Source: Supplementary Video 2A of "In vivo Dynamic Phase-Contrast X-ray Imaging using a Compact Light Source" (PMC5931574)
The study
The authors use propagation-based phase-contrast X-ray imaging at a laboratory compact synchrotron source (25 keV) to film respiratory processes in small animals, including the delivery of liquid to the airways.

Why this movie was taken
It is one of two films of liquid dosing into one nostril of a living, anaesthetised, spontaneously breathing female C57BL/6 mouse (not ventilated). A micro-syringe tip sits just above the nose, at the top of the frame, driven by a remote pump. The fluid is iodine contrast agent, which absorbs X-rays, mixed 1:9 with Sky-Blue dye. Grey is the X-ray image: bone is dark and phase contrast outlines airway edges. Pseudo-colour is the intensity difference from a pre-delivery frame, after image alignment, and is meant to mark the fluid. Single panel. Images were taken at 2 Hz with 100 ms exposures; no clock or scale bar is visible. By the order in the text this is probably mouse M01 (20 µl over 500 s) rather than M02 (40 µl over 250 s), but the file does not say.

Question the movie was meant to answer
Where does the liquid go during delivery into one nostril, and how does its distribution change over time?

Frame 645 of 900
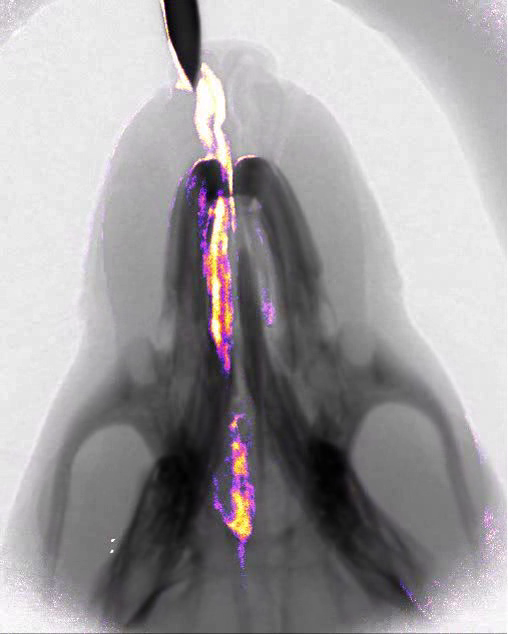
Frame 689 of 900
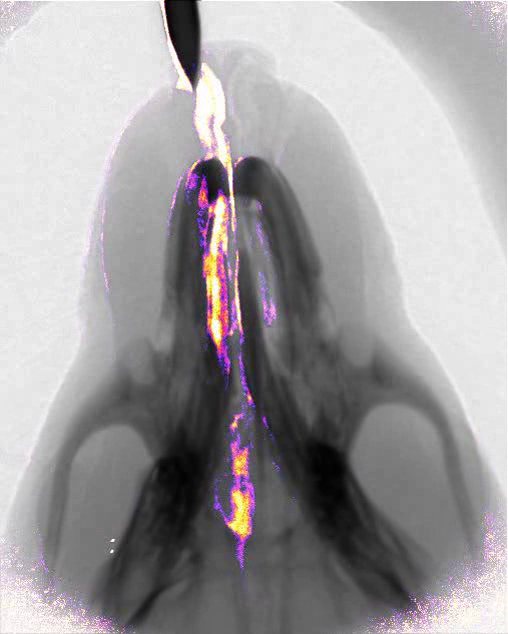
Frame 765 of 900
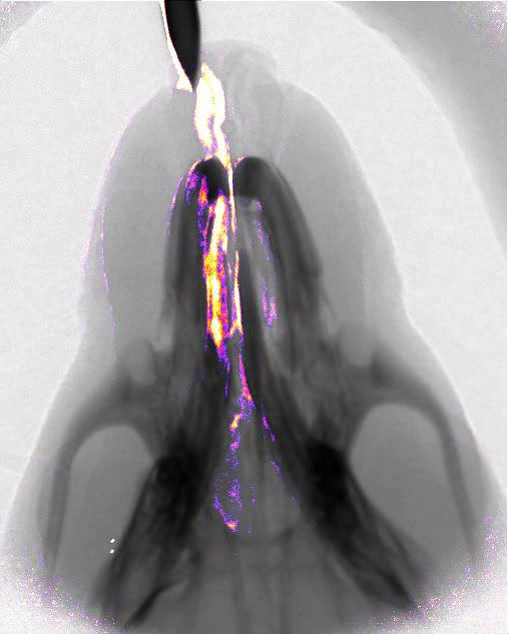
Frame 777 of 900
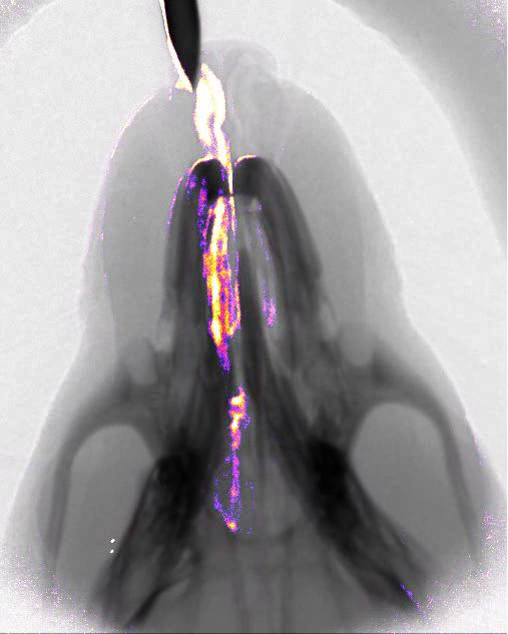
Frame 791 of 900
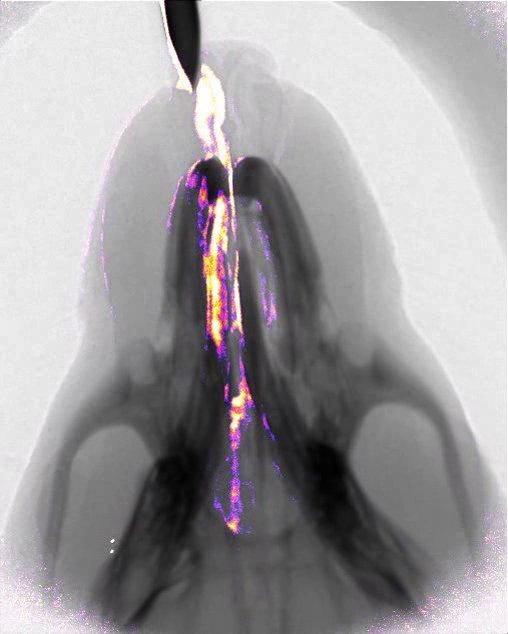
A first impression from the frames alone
Rear airway empties in about 1 s while the front stores and a first-site bead stay, then refilling begins. The frames show a large rear pool (745) gone by 765, while the turbinate and vestibular stores are unchanged and a first-site bead remains. My notes place the loss between two samples about 1 s apart. By 777 the first site is brighter. Known ciliary speeds are far too slow, so a local, fast and probably reflex or airflow event is needed. A single swallow fits the sharp spatial limit and would be a rare direct view of liquid clearance under anaesthesia. Aspiration or an expiratory burst would look similar. No lining of the rear tube follows, unlike frame 213, which slightly favours a swallow.

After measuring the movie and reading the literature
Liquid pool behind mouse nose vanishes within a second
In one anaesthetised mouse dosed slowly through one nostril, a liquid pool at the back of the nose was lost once, within one second, while the liquid nearer the nostril stayed; whether a breath, a swallow or simple drainage did it cannot be told from the film.

The cause of this event cannot be tested with this film: there is no breathing or muscle record, the throat and lungs are out of view, and frame 764 was not available. What can be tested is whether the event is real, and it is.

Liquid dripped slowly into one nostril of mouse M01 gathered as a pool at the back of the nose and stayed for over a minute. Between frames 763 and 765, one second apart, the pool lost 82% of its colour signal and the thread below it vanished, while the bead, turbinate and vestibular stores barely changed. This happened once. Registration moved by 0.05 px or less, no frames repeat, and the uncoloured grey values brighten too. The pool had already lost about 14% over the preceding 16 s.

The liquid did not reappear upstream or in the other nasal cavity, so it probably left towards the throat, though saturated colours limit that test. The first reader argued for a swallow because no lining of the tube followed. A faint darkening of the far wall does follow, and 3 of 4 frames exceed anything seen in the same posture, but the trace is partly linked to image shift, so I treat it as suggestive.

Mouse M02, dosed four times faster, shows full-width liquid bands. In 3 sequences they move towards the nose and in 3 apparently away from it, in an animal held upright. All 3 strict one-frame clearances there come with a gain upstream, one of them weak. That shows a force other than gravity acting in M02. It does not carry over simply: in M01, 0 of 6 losses, including this one, show an upstream gain. The M01 pattern is one-way, which fits a swallow or drainage as well as a breath.

I put an airflow-driven release at about 40%, a swallow at about 30% (mouse swallows last about 0.1 s) and passive gravity-capillary failure at about 25%. Artefact is under 3%. The remainder is unassigned.

The paper describes gradual drainage only, and Figure 3 ends at 112 s for M01, well before the event at about 361 s. No paper I opened reports such an event, but the group's 2011 and 2013 dosing studies, cited in a later paper, could not be read. Sudden clearance of pooled liquid is ordinary physiology; the moving bands in M02 are the more interesting lead. Airflow and swallowing-muscle recording, with imaging at 20 Hz or more and the larynx in view, would decide.

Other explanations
(1) Swallow or similar reflex, about 30%. For: one-way caudal loss with no upstream gain, as in all 6 M01 losses; triggered swallows last 114 ± 19 ms in anaesthetised mice, so one fits between samples. Against: no tissue displacement seen (not decisive); M02 rostral bands need another force. The first reader's 'no lining follows' argument is weakened, not overturned.
(2) Passive gravity/capillary failure, about 25%. For: head-high animal, 14% prior loss and a hanging thread, caudal loss only. Against: airflow or some other force lifts liquid in M02; the possible far-wall film would need the liquid to cross the lumen.
(3) Aspiration is a destination rather than a cause; not separable from swallowing here.
(4) Registration, splice or display artefact, under 3%.
(5) Ciliary clearance, under 1%: the paper reports 0-3 mm/min in the trachea.

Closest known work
Nearest opened: PMC5931574 (source), same movie, gradual drainage described only. New relative to it: one timed abrupt loss in M01, and two-way full-width bands in M02.
PMC10264072 (opened, passages): swallow duration in anaesthetised mice by EMG; compatible time scale, no nasal liquid.
PMC6927518 (opened, passages): group's methods review; fluid delivery and nasal breathing, no such event in the passages read.
PMC9151774 (opened, passages): cites Donnelley 2011 (Gene Ther) and 2013 (J Aerosol Med) on fluid dosing dynamics in mouse nasal and lung airways. Those two papers were not found or read and could already show such plugs.
PMC7467334 (opened, passages): beamline review citing liquid instillation into mouse lung; no nasal clearance in the passages read.
PMC3286442 (opened, passages): intranasal dosing and anaesthesia; notes alert mice swallow much of a dose; endpoint data.
PMC7615153 (not opened): plug-formation theory for coated tubes.

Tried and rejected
Alignment jump, duplicate frames, overlay failure: rejected. Rostral displacement of the M01 pool: no gain, limited by saturation. Tissue movement as a sign of swallowing: none found, not decisive. Upstream column change: registration effect. My earlier statements that the M01 wall film is a clean 2.5-level, eight-second signal, that 79-80 is a full M02 clearance, and that M01 and M02 share one mechanism were narrowed after a check (at 80 the tube still had 516 coloured px). Volume not estimated: saturated colours, uncertain scale bar.

